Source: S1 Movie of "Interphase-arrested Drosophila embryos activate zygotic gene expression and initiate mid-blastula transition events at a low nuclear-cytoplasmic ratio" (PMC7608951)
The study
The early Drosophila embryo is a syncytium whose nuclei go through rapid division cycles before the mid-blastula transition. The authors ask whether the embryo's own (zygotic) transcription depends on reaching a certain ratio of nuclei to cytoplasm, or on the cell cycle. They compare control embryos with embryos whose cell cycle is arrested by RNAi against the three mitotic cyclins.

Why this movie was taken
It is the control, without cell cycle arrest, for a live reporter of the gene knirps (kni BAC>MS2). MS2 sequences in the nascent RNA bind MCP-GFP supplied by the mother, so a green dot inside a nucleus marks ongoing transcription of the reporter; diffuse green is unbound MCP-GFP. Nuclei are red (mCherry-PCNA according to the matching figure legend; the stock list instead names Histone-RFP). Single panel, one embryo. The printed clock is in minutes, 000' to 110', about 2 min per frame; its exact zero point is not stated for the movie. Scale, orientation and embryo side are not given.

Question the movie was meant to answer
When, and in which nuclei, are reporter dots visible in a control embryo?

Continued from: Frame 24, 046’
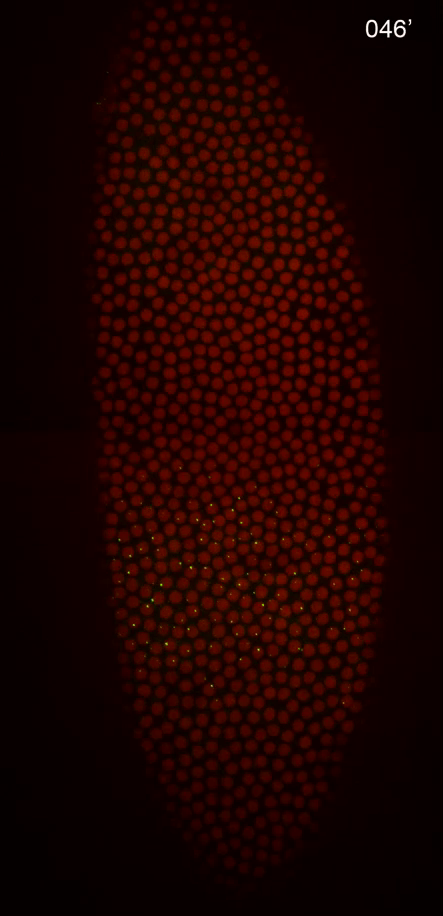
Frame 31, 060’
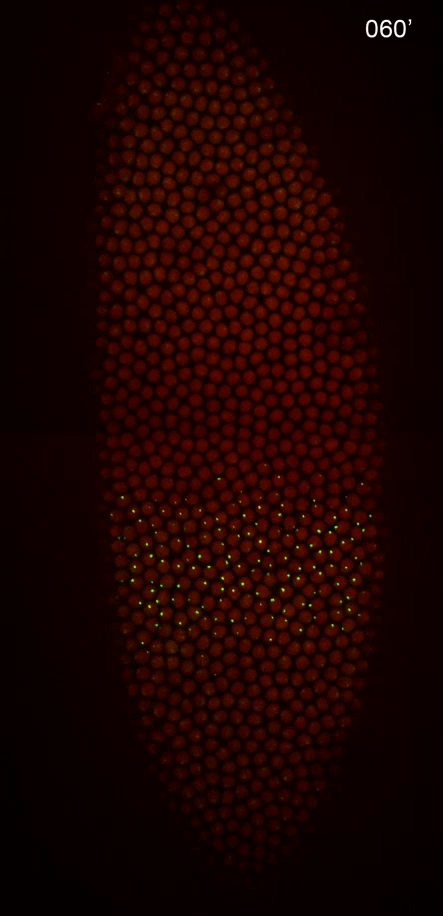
The embryo has turned its scattered knirps restart into strong transcription in a sharply bounded band. Active nuclei peak at about 160 to 180 already by 048', then settle near 145 while dots brighten, so gene copies probably carry more polymerases. The fall comes from the edges: stray dots toward mid-embryo and the reporter-end pole mostly fade by 052' to 056', leaving only a few weak ones. Gap repressors probably silence copies that fired early outside the domain. A mid-posterior band fits known knirps expression, supporting this end as posterior.

Nuclei re-formed at 042' are still intact after 18 minutes, against about 14 last cycle, so interphase has lengthened again, as expected of cycle 14. They dim slowly without swelling, so bleaching is a likelier cause than dilution or mitosis. Nuclei of the opposite half slide about one nuclear spacing away from the band, probably relaxing after the division, as nuclei do for up to half of the following interphase in other embryos [PMC3813724].

From about 056', nuclei in the opposite half gain faint, soft foci and more nuclear haze. These could be PCNA on late-replicating DNA, MCP-GFP accumulation or weak reporter activity; they are too diffuse to count as knirps activation.

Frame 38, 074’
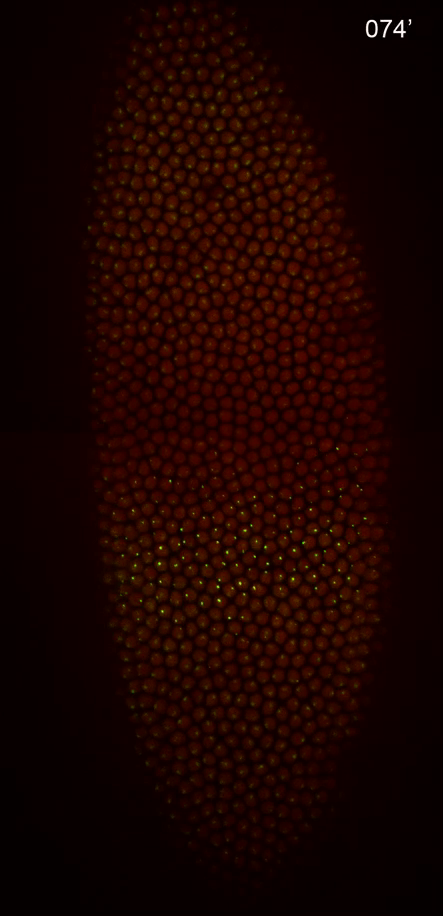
The embryo has probably ended its rapid divisions and is in the long cycle 14 interphase. Nuclei that re-formed at 042' are still intact and just as densely packed about 32 minutes later, against roughly 14 minutes in the cycle before.

The knirps band persists, but strong transcription becomes sparser. Bright MCP-GFP dots fall by about a third by 070'; a partial recovery at 072' comes with a brightening of the whole embryo in both channels, so it is probably a focus change. The domain also moves: its polar-side edge retreats by about one nuclear row and its mid-embryo edge advances by about as much, while the nuclei themselves barely move. Gene copies therefore switch off on one side and on at the other. Posterior gap domains are known to shift anteriorly at this stage [PMC5291410], which again suits this end being posterior.

Outside the band, the soft foci strengthen until about 070', usually one per nucleus across most of the opposite half and fainter toward the reporter-end pole. They are clearly broader than the band's dots. Their breadth and wide spread favour MCP-GFP gathering in a nuclear compartment, perhaps the nucleolus, over knirps activation, though weak reporter activity remains possible. They look more like MCP-GFP than PCNA, which weakens the late-replication explanation.

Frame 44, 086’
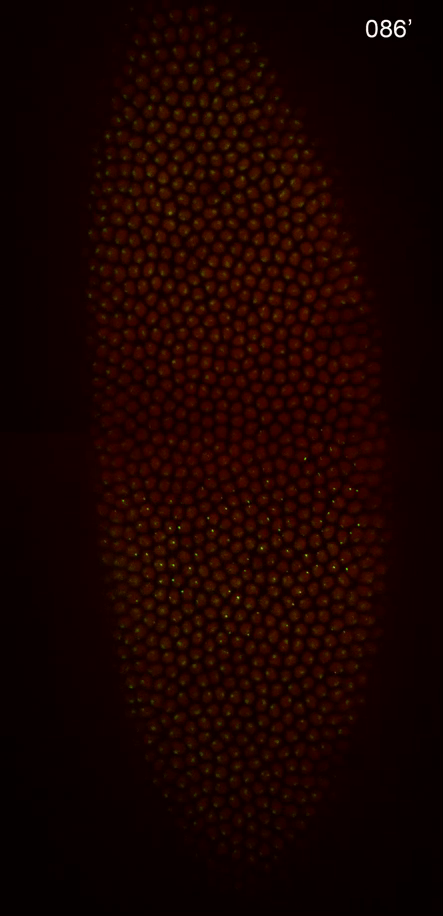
The embryo remains in one long interphase, probably cycle 14, and knirps reporter transcription is declining inside its band. Many nuclei still carry sharp MCP-GFP dots through 080', but from 082' these weaken, and by 086' bright ones are scattered, about half as many as at 074'. Because no nucleus has divided, mitosis cannot explain the loss. Gap-factor input to the reporter is probably changing, leaving fewer copies bursting strongly, though sites moving out of focus could add to it. Relative to the nuclei the band shows no further clear displacement over these 12 minutes, so it is now mainly thinning.

Nuclei everywhere become slightly narrower and less regularly round, and both ends of the visible sheet move about half a nuclear spacing toward mid-embryo, so packing tightens slightly. In other embryos, cycle 14 nuclei elongate inward as cellularization begins; that would shrink their surface outline, but this view shows no membranes or depth.

The soft foci persist for all 12 minutes in the opposite half and become clearer in mid-embryo and toward the reporter-end pole. This spread across regions, while the band fades, further favours a general nuclear compartment over knirps activation.

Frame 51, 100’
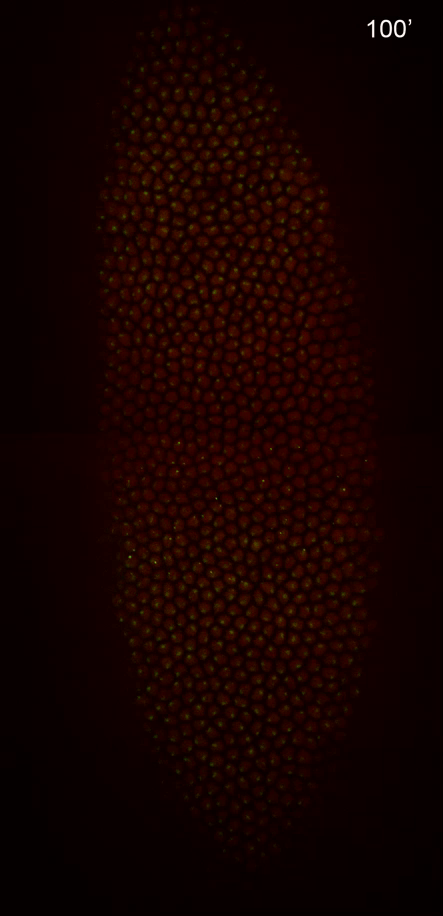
The embryo is shutting down most knirps reporter transcription while staying in its long, probably cycle 14, interphase. Bright MCP-GFP dots in the band thin step by step, from nearly fifty at 086' to about forty at 090' and thirty by 092' to 096', then drop to about ten by 098'; at 100' fewer than ten bright ones and some small ones remain. With nuclei intact for 58 minutes, mitosis cannot explain this. Loss of activators or rising gap-gene repression is likelier, although deeper or out-of-focus sites could contribute.

The survivors lie mainly on the mid-embryo side of the old band. Their number is small, but the displacement exceeds the movement of the nuclei there, so late activity may have retreated anteriorly, as posterior gap domains do [PMC5291410].

The nuclear sheet itself is converging: nuclei near both ends have moved by nearly one spacing toward mid-embryo since 086', in opposite directions, so this is not drift of the whole embryo. The soft foci persist, usually one per nucleus and often at its rim, including in the former band, which again separates them from knirps activity. Nuclei become more irregular in outline and spacing, and the visible sheet narrows slightly at the flanks, compatible with late cellularization, but no membranes or furrow are visible.

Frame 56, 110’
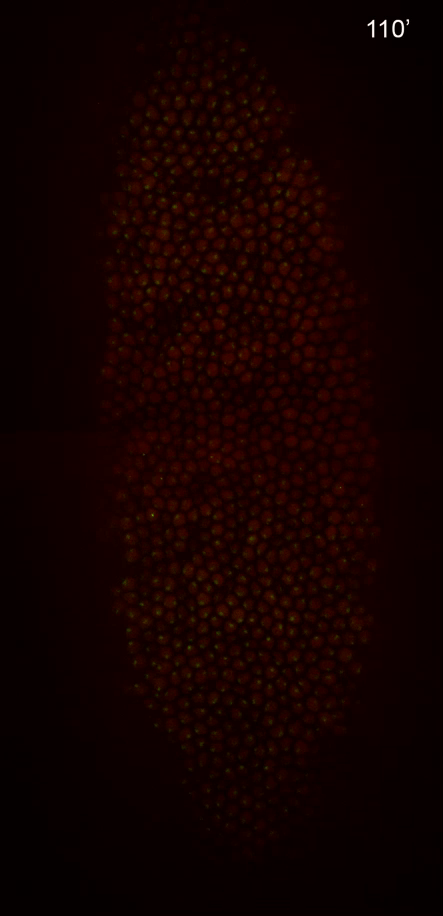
The embryo has now nearly silenced the knirps reporter. The few sharp MCP-GFP dots of 100' thin out by 104', and by 110' only a couple of weak ones remain, scattered within the old band. Nuclei have stayed intact for 68 minutes, so developmental regulation probably ended transcription, although sites moving out of focus could be missed. The soft foci persist in both halves, further separating them from knirps activity.

The nuclear sheet is probably beginning to deform at gastrulation. Its ends keep converging: in the last 10 minutes nuclei near the presumed posterior end advance by almost another nuclear spacing toward mid-embryo, and those near the anterior end move back by about half of one. From about 102' to 104', a notch deepens on one flank of the presumed anterior half, and by 110' nuclei fade from irregular gaps nearby and around mid-embryo. Convergence from both sides and the timing fit gastrulation, and the flank notch could be an early cephalic furrow, but without membranes or depth, nuclei sinking out of focus or embryo deterioration remain possible.

Across this control, reporter dots appeared regionally in every interphase and vanished at each mitosis; only the long, probably cycle 14, interphase let transcription rise, persist and decline without division.

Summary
The embryo's nuclei share one cytoplasm, in which Cdk1 activity probably spreads as waves and divides them almost together. Nuclei lost their marker at 002', 014'–016' and 034'–038', and refilled from 006', 020' and 042'. This release and re-import fits PCNA better than histone. Nuclei on the visible surface nearly doubled each time, from about 115 to 225, 410 and 790. Successive interphases lasted about 8, 14 and at least 68 minutes. The last is probably cycle 14, so the earlier ones were probably 11 (in progress at 000'), 12 and 13.

Each mitosis ended knirps reporter transcription, probably by condensing chromosomes and releasing nascent RNA. Each new interphase restarted it in the same half, in more nuclei and for longer. In the long interphase, active nuclei rose from about 70–90 at 046' to a peak of about 160–180 at 048', then settled near 145 in a sharp band by 060'. The band moved about one nuclear row toward mid-embryo by 074', relative to the nuclei, declined from about 082' and nearly ended by 110'. Gap factors probably shape it. From about 074', and faster after 086', both ends of the nuclear sheet converged on mid-embryo; with the notch from about 102', this may lead into gastrulation.

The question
Reporter dots are visible in every interphase filmed: a few at 000', then from 010', 024' and 044'–046', each time about 4 minutes or less after nuclei re-form. They lie almost only in the presumed posterior half, becoming a mid-posterior band. They are absent during mitosis (002', 016', 038') and nearly gone at 110'. The movie answers when and where clearly for the visible surface. It is only partly clear for exact nuclei: weak, deep or polar dots could be missed, and soft foci complicate the late frames. It cannot separate nuclear-to-cytoplasmic ratio from cell cycle, because both advance together; the arrested embryos are needed.

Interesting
1. The restart lag stays near 4 minutes, but the nuclei active by then rise from two or three (010') to about 15 (024') and at least 70 (046'). The lag agrees with the 3 minutes from mitotic exit to transcription reported elsewhere [PMC12754778] plus time to copy the MS2 repeats; the rising response could be activator build-up or mitotic memory. The pattern is fairly sure, the cause is not. Test: track mother–daughter lineages and perturb activators or pioneer factors such as Zelda.

2. Soft foci, usually one per nucleus and broader than the band's dots, appear outside the band from about 056' and persist as it fades. The companion movie of a cell cycle–arrested embryo shows similar foci outside its band late on, so they are not peculiar to this embryo. They may be MCP-GFP in the nucleolus or another nuclear body. Their spread is sure, their identity unknown. Test: image MCP-GFP without an MS2 reporter, with a fibrillarin or histone-locus-body marker.

3. Soft MCP-GFP patches remain in the former band through mitosis (036'–040'), possibly released reporter RNA around dividing nuclei. Confidence is low to moderate. Test: single-molecule FISH for MS2 RNA in mitotic embryos, with a membrane or chromatin marker.

